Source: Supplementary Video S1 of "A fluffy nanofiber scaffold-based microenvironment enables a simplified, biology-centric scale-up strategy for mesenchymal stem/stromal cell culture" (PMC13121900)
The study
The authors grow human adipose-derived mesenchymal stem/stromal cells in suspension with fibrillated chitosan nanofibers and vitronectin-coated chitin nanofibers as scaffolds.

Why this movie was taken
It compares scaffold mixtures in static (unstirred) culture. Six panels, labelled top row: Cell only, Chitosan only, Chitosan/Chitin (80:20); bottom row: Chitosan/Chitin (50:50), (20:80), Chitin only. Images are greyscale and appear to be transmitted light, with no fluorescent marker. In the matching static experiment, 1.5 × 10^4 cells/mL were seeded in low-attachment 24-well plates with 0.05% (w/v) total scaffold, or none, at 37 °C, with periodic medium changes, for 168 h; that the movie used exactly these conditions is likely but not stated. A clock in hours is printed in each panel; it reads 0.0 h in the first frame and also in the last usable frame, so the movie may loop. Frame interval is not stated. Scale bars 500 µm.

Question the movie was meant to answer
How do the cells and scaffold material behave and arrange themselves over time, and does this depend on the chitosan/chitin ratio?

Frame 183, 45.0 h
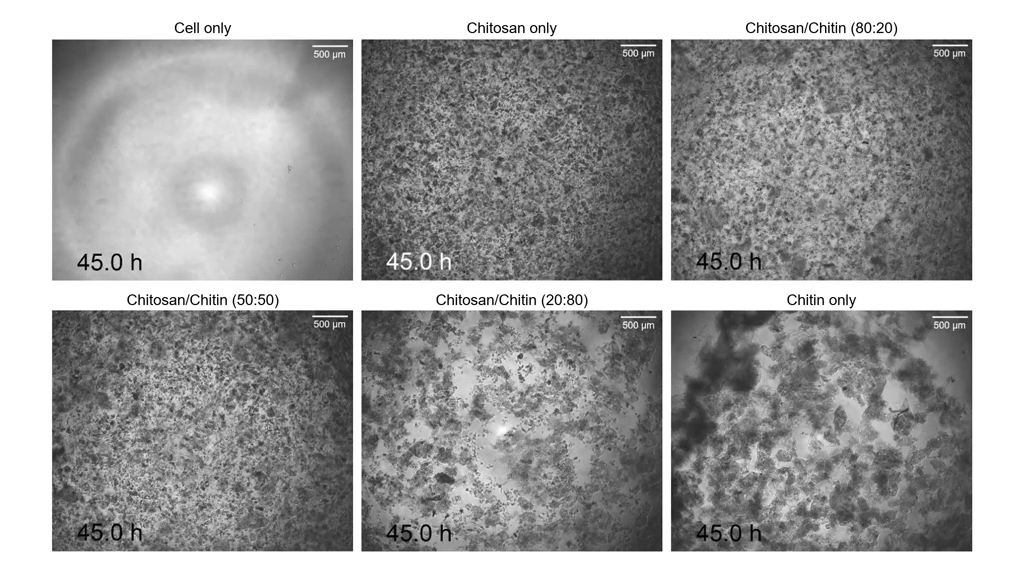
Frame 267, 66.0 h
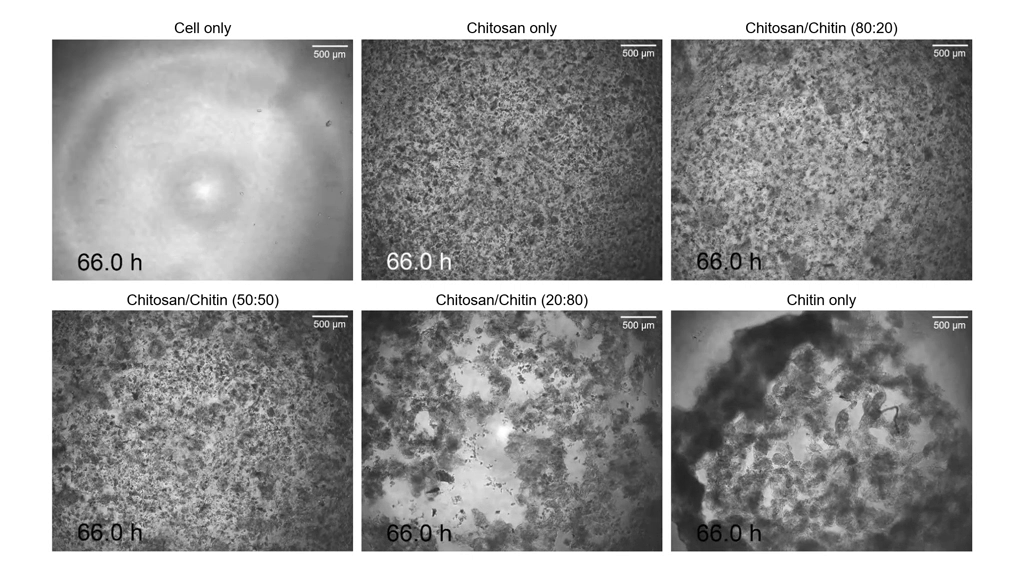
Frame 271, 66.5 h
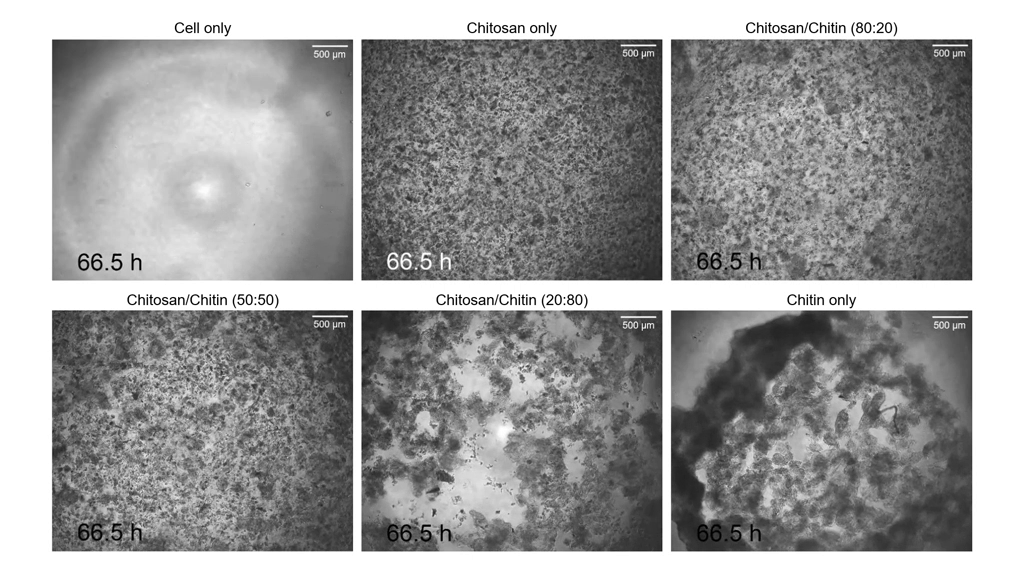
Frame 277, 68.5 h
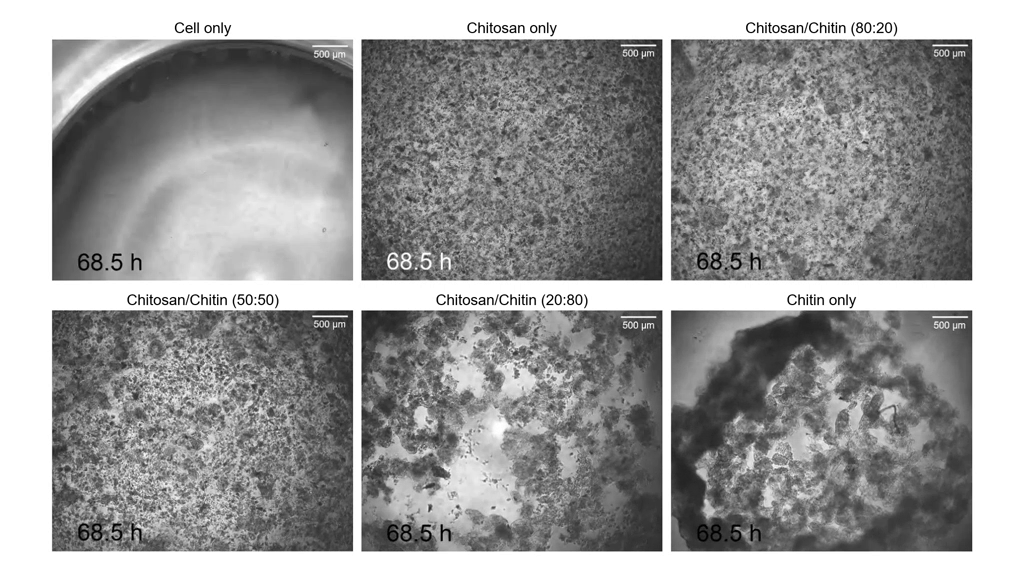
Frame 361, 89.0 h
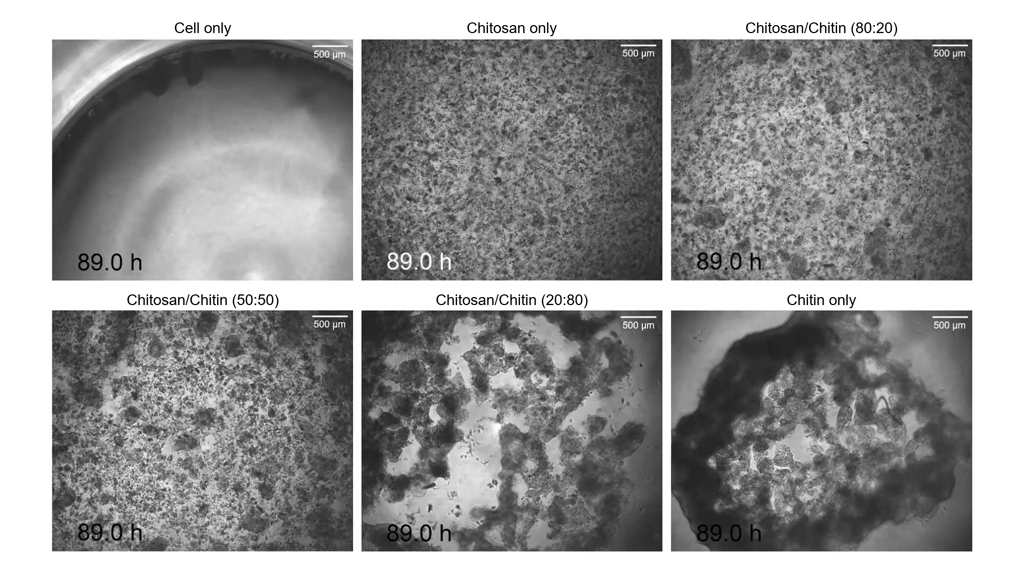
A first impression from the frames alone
Compaction runs as an edge front while the mat's interior stays nearly fixed for almost three days. Seen: from about 28 h to 94 h the thick rim advances inward by very roughly a millimetre, first on one side and later on the others. The oval floc beside the hooked fibre shifts by no more than about 0.2 mm, and the interior gaps keep their arrangement. A uniformly contracting free sheet should move interior points in proportion to their distance from a fixed centre. Inference: cells may strain only the unopposed edge, or the interior may be pinned to the floor and peel off as a rolling front. Pinning would contradict my earlier reading that the mat was only weakly anchored. The oval floc could also lie near the natural centre of contraction, so many landmarks are needed.

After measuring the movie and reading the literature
Cell-laden chitin mat shrinks from its edge inward
In the one well filmed, a mat of chitin fibres and stem cells squeezes mainly at its outer margin for almost three days while its middle barely moves, and the middle closes quickly only after the first medium change, which also knocks the mat out of place.

One well, one displacement event: every claim here is limited to that. The cause is untested, because the file has no cell-free chitin, no sham exchange and no z-stack.

In the chitin-only well, cells and settled fibres form a loose mat that pulls together over four days. The first reader saw the margin move in while the middle stayed put. The pixels confirm this. From 28 to 94 h the plate does not shift. Material within 400 µm of the flow centre moves a few micrometres, material at 1.0-1.2 mm about 150 µm, and at 1.8-2.0 mm about 460 µm. A uniformly shrinking sheet would keep displacement/radius constant; here it climbs from 0.01 to 0.24, while a synthetic uniform shrink gave a flat 0.22-0.24. Remaining area is 0.89 in the core and 0.48 at 1.6-2.0 mm. Beyond 2 mm the profile falls back, probably from lost rim texture.

Two details need correcting. This is a graded zone about 0.6 mm deep, not a sharp front. The tracked rim moves 0.4-0.65 mm; a millimetre cannot be shown. The staggered timing is real: the left margin moves first and stalls, and the right follows.

None of the four other scaffold panels repeats it. Three barely move, and 20:80 breaks into local clusters with no quiet core, although it is mostly chitin. The other movies cannot test it.

The best explanation, inferred, is a contractile sheet restrained by friction on the flat floor (plate). At 95 h the first medium change displaces the mat. In matched 10.5 h windows, 6 of 6 interior circles lost 0-11% of area before and 6 of 6 lost 25-72% after; landmark-pair distances fell by a median of 0.6% and 23%. That fits release, but is not clean. Half the medium was renewed, the mat was reoriented, the circles are not the same marked material, and movement rose in all four other scaffold panels too. No obvious instant recoil appears, favouring drag over stored tension. Uneven cell loading, intrinsic edge effects and fresh medium remain open.

The paper cites this movie only for fibres entangling into aggregates. Figures 2 and 6, the Discussion and the supplement add no strain analysis. The physics is known: contracting microtubule networks show the same superlinear profile and edge build-up, actomyosin sheets contract from the boundary, and anchored collagen matrices shrink when released. What is left as new is the gradient in this material and its timing against the medium change.

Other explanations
1. Intrinsic edge mechanics without floor pinning, about 20%. For: active gels show superlinear velocity and edge densification from a stress step at the free edge against drag (PMC4764591), and boundary-first onset with non-stick surfaces (PMC6018151). Against: it does not by itself predict the jump at 95 h. Its drag term makes it hard to separate from the favoured model.

2. More cells or denser material at the margin, about 18%. For: Video2 at 24.5 h shows cells concentrated on some chitin clumps; rim is dark; sides differ in timing. Against: the interior contracts readily after 95 h (6 of 6 circles). No cell map exists here.

3. Fresh medium, rather than release, triggers the fast core closure, about 14%. For: movement rises in 4 of 4 other scaffold panels after the exchange. Against: it does not explain the gradient from 28 to 94 h, and in 80:20 and chitosan the increase is only a few micrometres with no area loss. It can coexist with any of the above.

4. Gravity slump in a curved well, under 2%: the supplement states a flat-bottom plate.

5. Artefact (drift, repeated frames, tracker bias towards zero in the middle), about 1%: debris static, synthetic shrink recovered in the core, template matching agrees.

6. Oval floc merely near the natural centre: true of that landmark, but rejected as the explanation because the many-point profile is nonlinear.

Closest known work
Nearest: PMC4764591 (opened by keyword), active contraction of microtubule networks. Same: velocity rises superlinearly with distance from the centre and material builds up at the edge, explained by active stress against drag. Differs: dynein/microtubule extract, minutes, no cells, no displacement event.

PMC6018151 (opened by keyword), actomyosin sheets: contraction starts at the boundary and proceeds inward, with peripheral densification and buckling. Differs: purified proteins, surfaces treated against sticking, linear velocity profile at the time shown.

PMC6650198 (opened by keyword), anchored fibroblast collagen matrices: anchored area roughly constant; flushing them loose lets them shrink, fast within 10 min then slowly. Differs: deliberate strong anchorage, collagen; here no obvious fast recoil.

PMC8947357 (opened by keyword), MSCs on Cellhesion MS: weak aggregates in static culture, severe aggregation with Cellhesion VP; no strain map in passages read.

PMC6702460 (opened by keyword), collagen gel contraction assay: no spatial strain in passages read.

PMC13121900: source paper.

Left as new: the measured strain gradient in one cell-laden chitin-fibre mat on a low-attachment plate, and the timing of core closure against the medium change. None of seven searches returned such a map.

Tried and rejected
Sharp travelling front: not supported; strain is graded, though 10% area loss comes later nearer the core. One-millimetre advance: not demonstrated.

Repeat in 20:80: tested and came out against; displacement/radius is highest near its centre (0.43-0.63) and falls outward (0.25), and Bessel is no better than linear.

My first before/after comparison (6% in 20 h versus 45% in 10.5 h) used unmatched regions, including mat margin and hole; replaced by a check. Even there, one pre-change circle towards the right lost 11%, and post-change circles vary widely (25-72%), with up to 11% of points ending in dark rim and some lost in backward checks.

Threshold areas and ray edge positions were noisy or contaminated by the well wall; not used. Points beyond 1900 µm excluded from the Bessel fits; the hinge and power fits in a check kept them. Later medium changes could not test release because the core was already dark. Literature; other hits not opened.

